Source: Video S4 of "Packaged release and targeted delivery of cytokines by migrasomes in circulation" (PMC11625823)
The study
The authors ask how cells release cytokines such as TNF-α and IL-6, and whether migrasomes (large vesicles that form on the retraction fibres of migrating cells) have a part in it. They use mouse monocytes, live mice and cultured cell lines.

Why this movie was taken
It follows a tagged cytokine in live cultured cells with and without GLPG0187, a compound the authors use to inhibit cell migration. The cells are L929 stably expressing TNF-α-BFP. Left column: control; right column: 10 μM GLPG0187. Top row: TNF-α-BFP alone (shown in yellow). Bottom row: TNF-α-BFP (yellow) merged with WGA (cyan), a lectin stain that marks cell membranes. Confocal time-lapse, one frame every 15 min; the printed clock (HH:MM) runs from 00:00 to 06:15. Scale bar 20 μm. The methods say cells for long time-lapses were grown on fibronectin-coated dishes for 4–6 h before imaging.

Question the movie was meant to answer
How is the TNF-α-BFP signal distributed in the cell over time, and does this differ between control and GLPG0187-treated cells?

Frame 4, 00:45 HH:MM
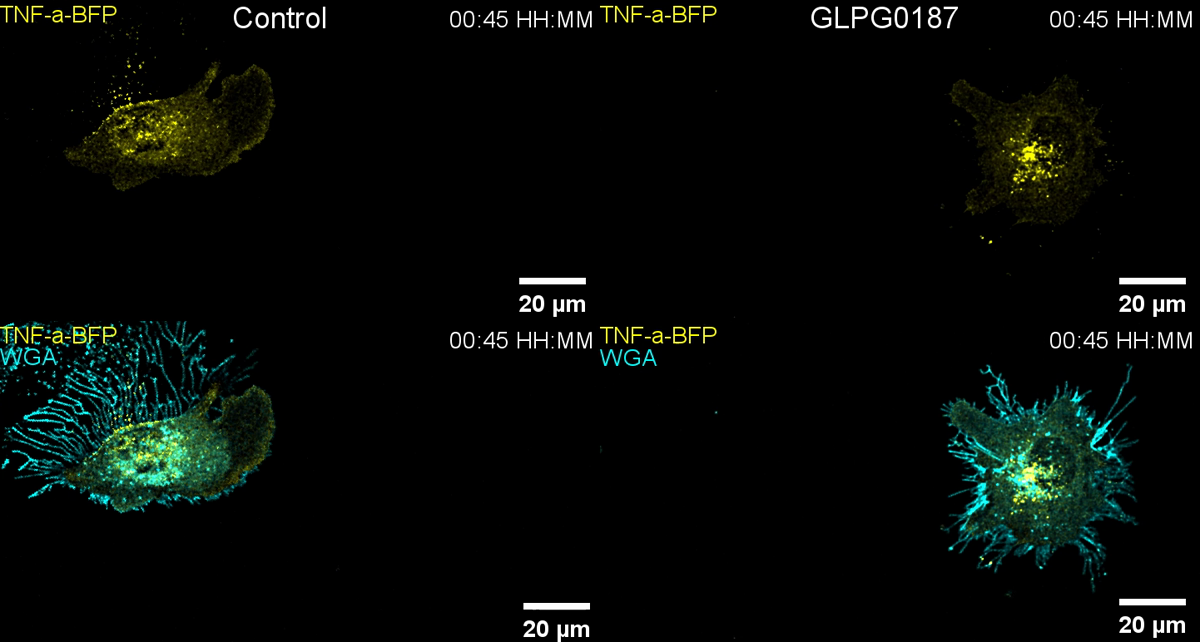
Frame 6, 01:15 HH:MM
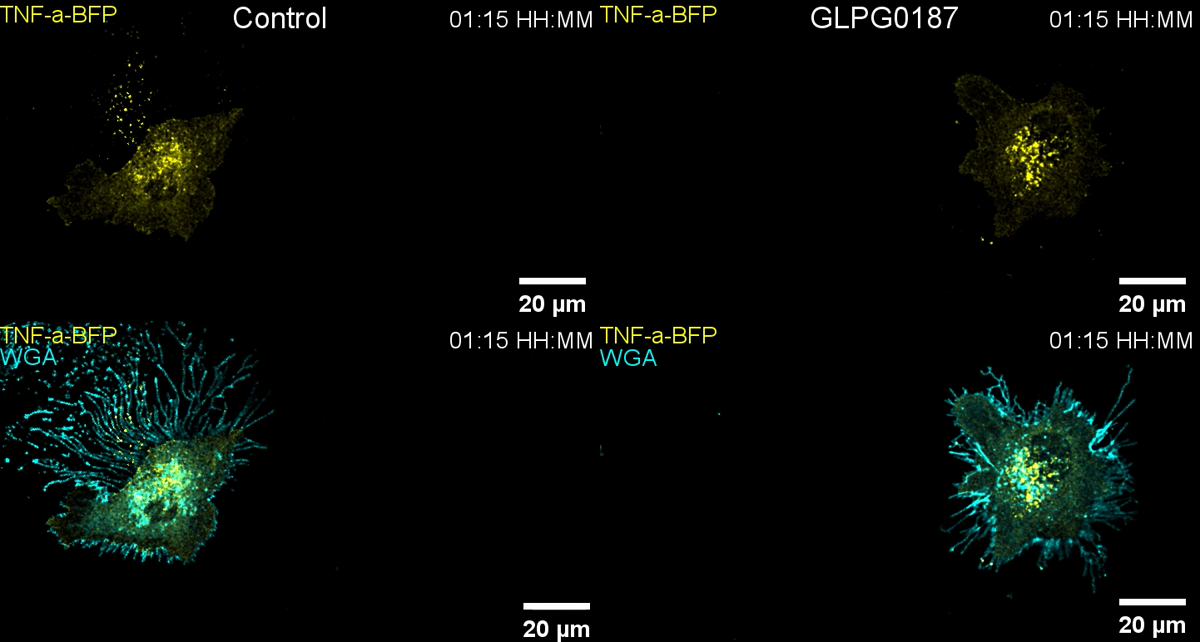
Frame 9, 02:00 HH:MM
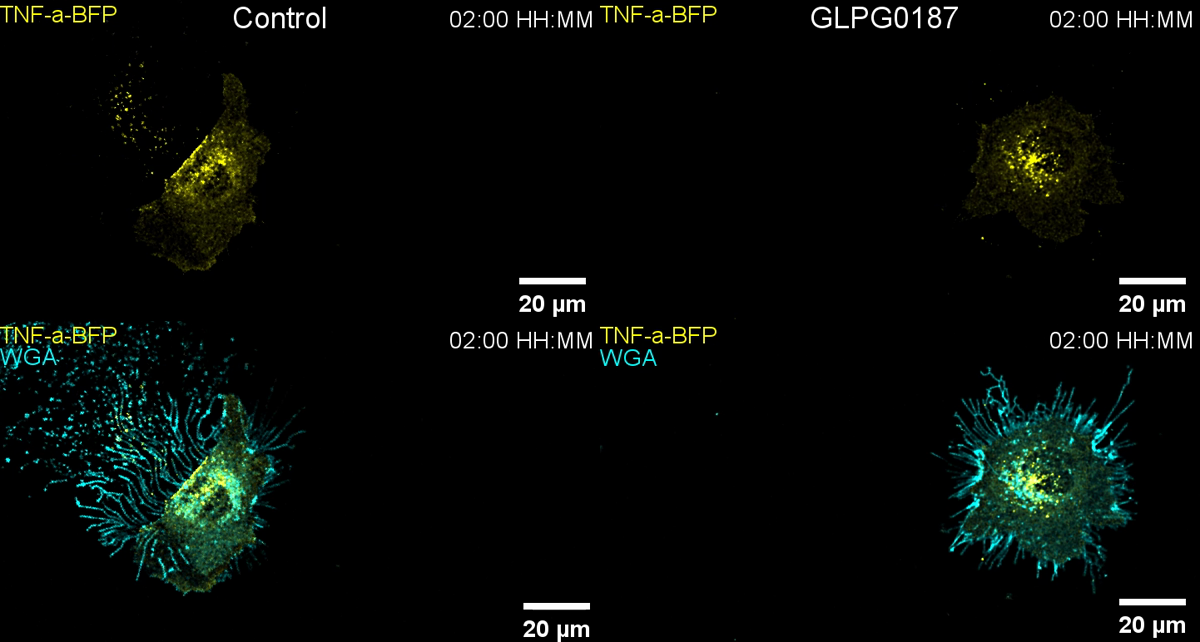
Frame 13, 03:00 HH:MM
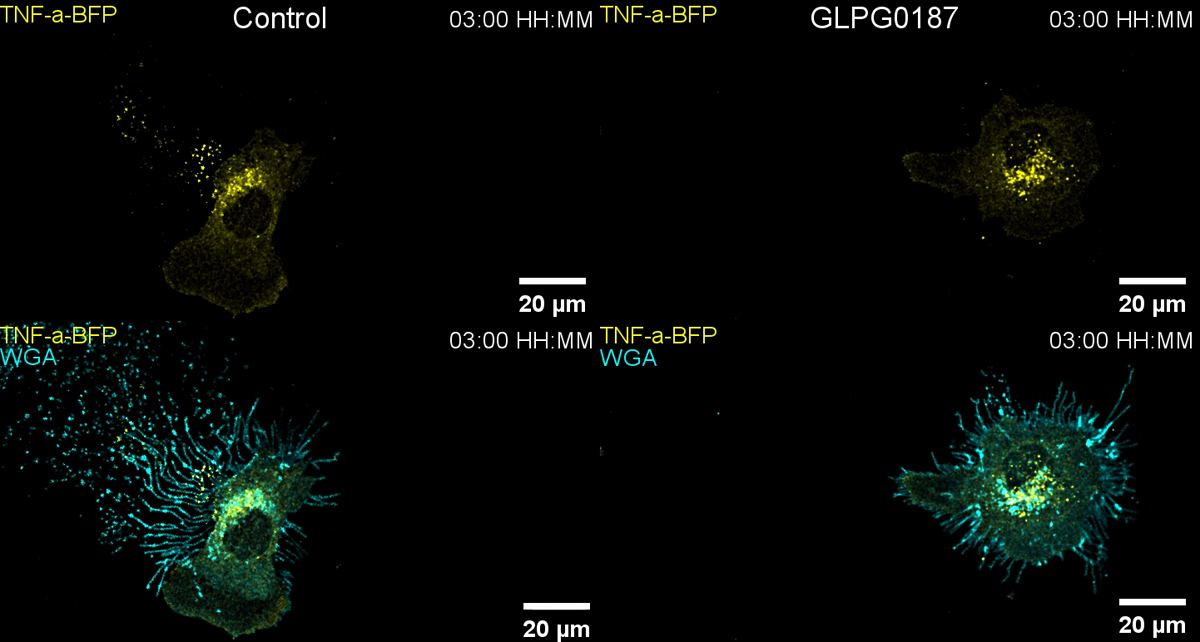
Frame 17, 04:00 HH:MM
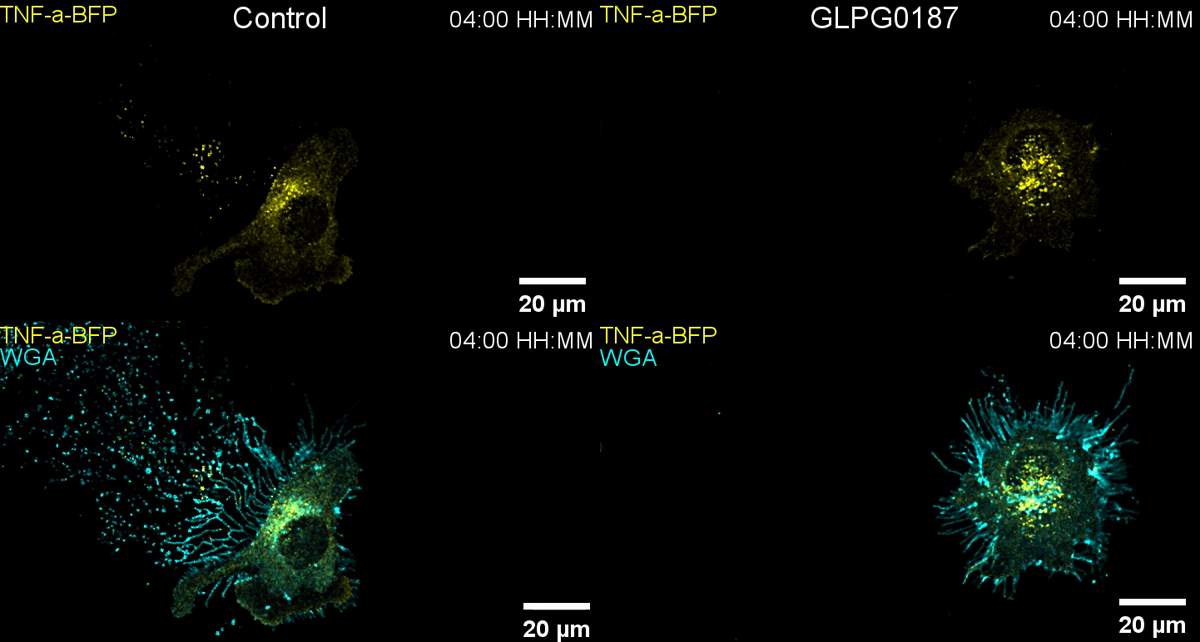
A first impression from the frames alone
The control cell's two lamellae alternate with a near-regular cycle of about 45-60 min. The notes describe competing fronts, but across the movie the alternation looks rhythmic. The upper lamella is broadest near 00:45, 01:45, 02:30, 03:30, 04:15, 05:00 and 05:45. The lower one opens near 01:00, 02:00, 02:45-03:00, 03:45-04:00, 04:45, 05:30 and, weakly, 06:15. These times are read by eye at 15 min sampling. Neither end wins, and the body advances between them, away from the fibre comb. This suggests an antiphase protrusion oscillator whose two sides average into directed migration. Competition for a shared pool of membrane tension, Rac or actin, or a slow microtubule or contractility cycle, could produce it. Out-of-phase side-to-side protrusion is known in other crawling cells, but this slow cycle is not mentioned in the background.

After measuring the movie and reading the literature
Crawling fibroblast alternates its two side lamellae
One migrating mouse fibroblast pushes out a broad sheet on one flank and then on the other, every 45-60 minutes as sampled, while moving forward; of the other three untreated cells, one shows similar but weaker switching, and 15-minute frames cannot fix the true period.

What is missing comes first. Whether this is a clock with a 45-60 min period needs frames every 1-2 min and many untreated cells; neither exists here. Its cause is untested.

What is seen is clear in one cell. The untreated L929 cell of Video S4 throws out a broad sheet on its upper flank, withdraws it while opening one on the lower flank, and repeats this for six hours as the body advances at about 12 µm/h. Ground newly covered by the two flanks is strongly opposed (r=-0.86), and gain above accompanies loss below (r=+0.70). The opposition holds at three thresholds, falling to r=-0.57 at the strictest. Maxima on each side are spaced 60,45,60,60,45,45 min.

The rhythm is less secure. A reshuffled series at this frame rate also peaks every 45 min on average, so only the regularity counts: CV 0.16 against about 0.33-0.40, p about 0.02, post hoc and uncorrected. A more restrictive spectral test fails (p=0.18). A cycle of about 21 or 12 min would look the same.

Of four untreated L929 cells, one shows strong antiphase and two show regular switching. The second, in Video S6, changes flank every 45 min by the sign of the gain angle (p about 0.01), matching the eye, but its gains are only weakly opposed (-0.25), its spectra are not significant (p=0.14 to 0.93) and its mask failed in dim frames. The S7 control, at 8 min, has a non-significant 49 min peak (p=0.27), and the S5 control keeps one broad front. The four treated or inhibited cells and THP-1 cells give no significant rhythm or were judged by eye only. So the behaviour is not general.

The best account is competition between two flank lamellae, one extending at a time (inference). Unclocked switching and a sweep along the front, which some frontal intermediates suggest, remain open.

The source paper studies vesicle polarity and secretion; Fig. 2b shows the cell at four times without mentioning alternation. The nearest paper opened, PMC5436877, describes lamellipodia at opposite ends of melanoma cells oscillating out of phase on fibronectin posts, with a Rac/Rho competition model. PMC3914813 describes lamellipodium cycles of about 10-18 min. Left as new are the flat substrate, cell type and transverse arrangement with forward travel: a new case of a known kind.

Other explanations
1. Random winner-take-all switching without a clock, about 0.4. For: antiphase follows whenever one protrusion exists at a time; the GLPG0187 cell reaches r=-0.63 on its best axis without significant rhythm; reshuffled data also peak every 45 min; front-restricted spectrum p=0.18. Against: cycle CV 0.16 vs about 0.33-0.40 expected, p about 0.02; S6 sign cycle p about 0.01.
2. Alias of a faster cycle (about 21 or 12 min), about 0.35. For: arithmetic; published whole-lamellipodium cycles of about 10-18 min (PMC3914813). Against, weakly: non-significant 48-49 min peak in the 8 min S7 control. Not excluded.
3. A wave sweeping along the front rather than two separate ends, about 0.25, not exclusive. For: gain near 0 deg between flanks in frames 10, 14 and 21; frontal bulges in S5. Against: several direct flips from about +40 to -75 deg.
4. Segmentation, drift or display artefact, under 0.03 for S4. Against: visible in both panels and at three thresholds; migrasome tracks stay put by eye. For S6, segmentation error is a real concern.

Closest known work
Nearest, opened: PMC5436877, a model paper summarising Park et al. 2017, melanoma cells on fibronectin-coated post arrays, persistent, random or oscillatory, with two lamellipodia at opposite ends oscillating out of phase. Same: protrusion of one with retraction of the other, on fibronectin. Left as new: L929 on flat fibronectin, ends set across the direction of travel with net advance, and possibly the slow timing. No period in minutes appeared in the passages returned.
PMC3914813 (opened): repeated lamellipodium formation and collapse, about 10-18 min, excitable actin; cites lateral waves and bulges. Differs: shorter cycle, not two-sided.
PMC7153896 (abstract only): quasi-periodic pole-to-pole reversal of cells on microlanes; the whole cell reverses under confinement.
PMC7380942 (abstract only): Rac1/Rho oscillations drive front protrusions and retractions.
Keratocyte bipedal locomotion and PI3K-dependent fibroblast reorientation are recalled from memory; searches did not retrieve them, so they are leads only and could be closer.

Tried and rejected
Front-restricted gain-difference spectrum in S4: p=0.18, kept as evidence against. First S6 mask missed dim lamellae; a local-density mask improved it but still lost frames 5-6. S7 control 2-frame-step p=0.022 and S5 control 2-frame-step p=0.032 discarded: overlapping differences are smoothed and invalidate the permutation null. Strict rotating wave not adopted because the order between flanks is inconsistent. A last literature search was refused. Dropped on review: that alternation widens the fibre fan (never measured).

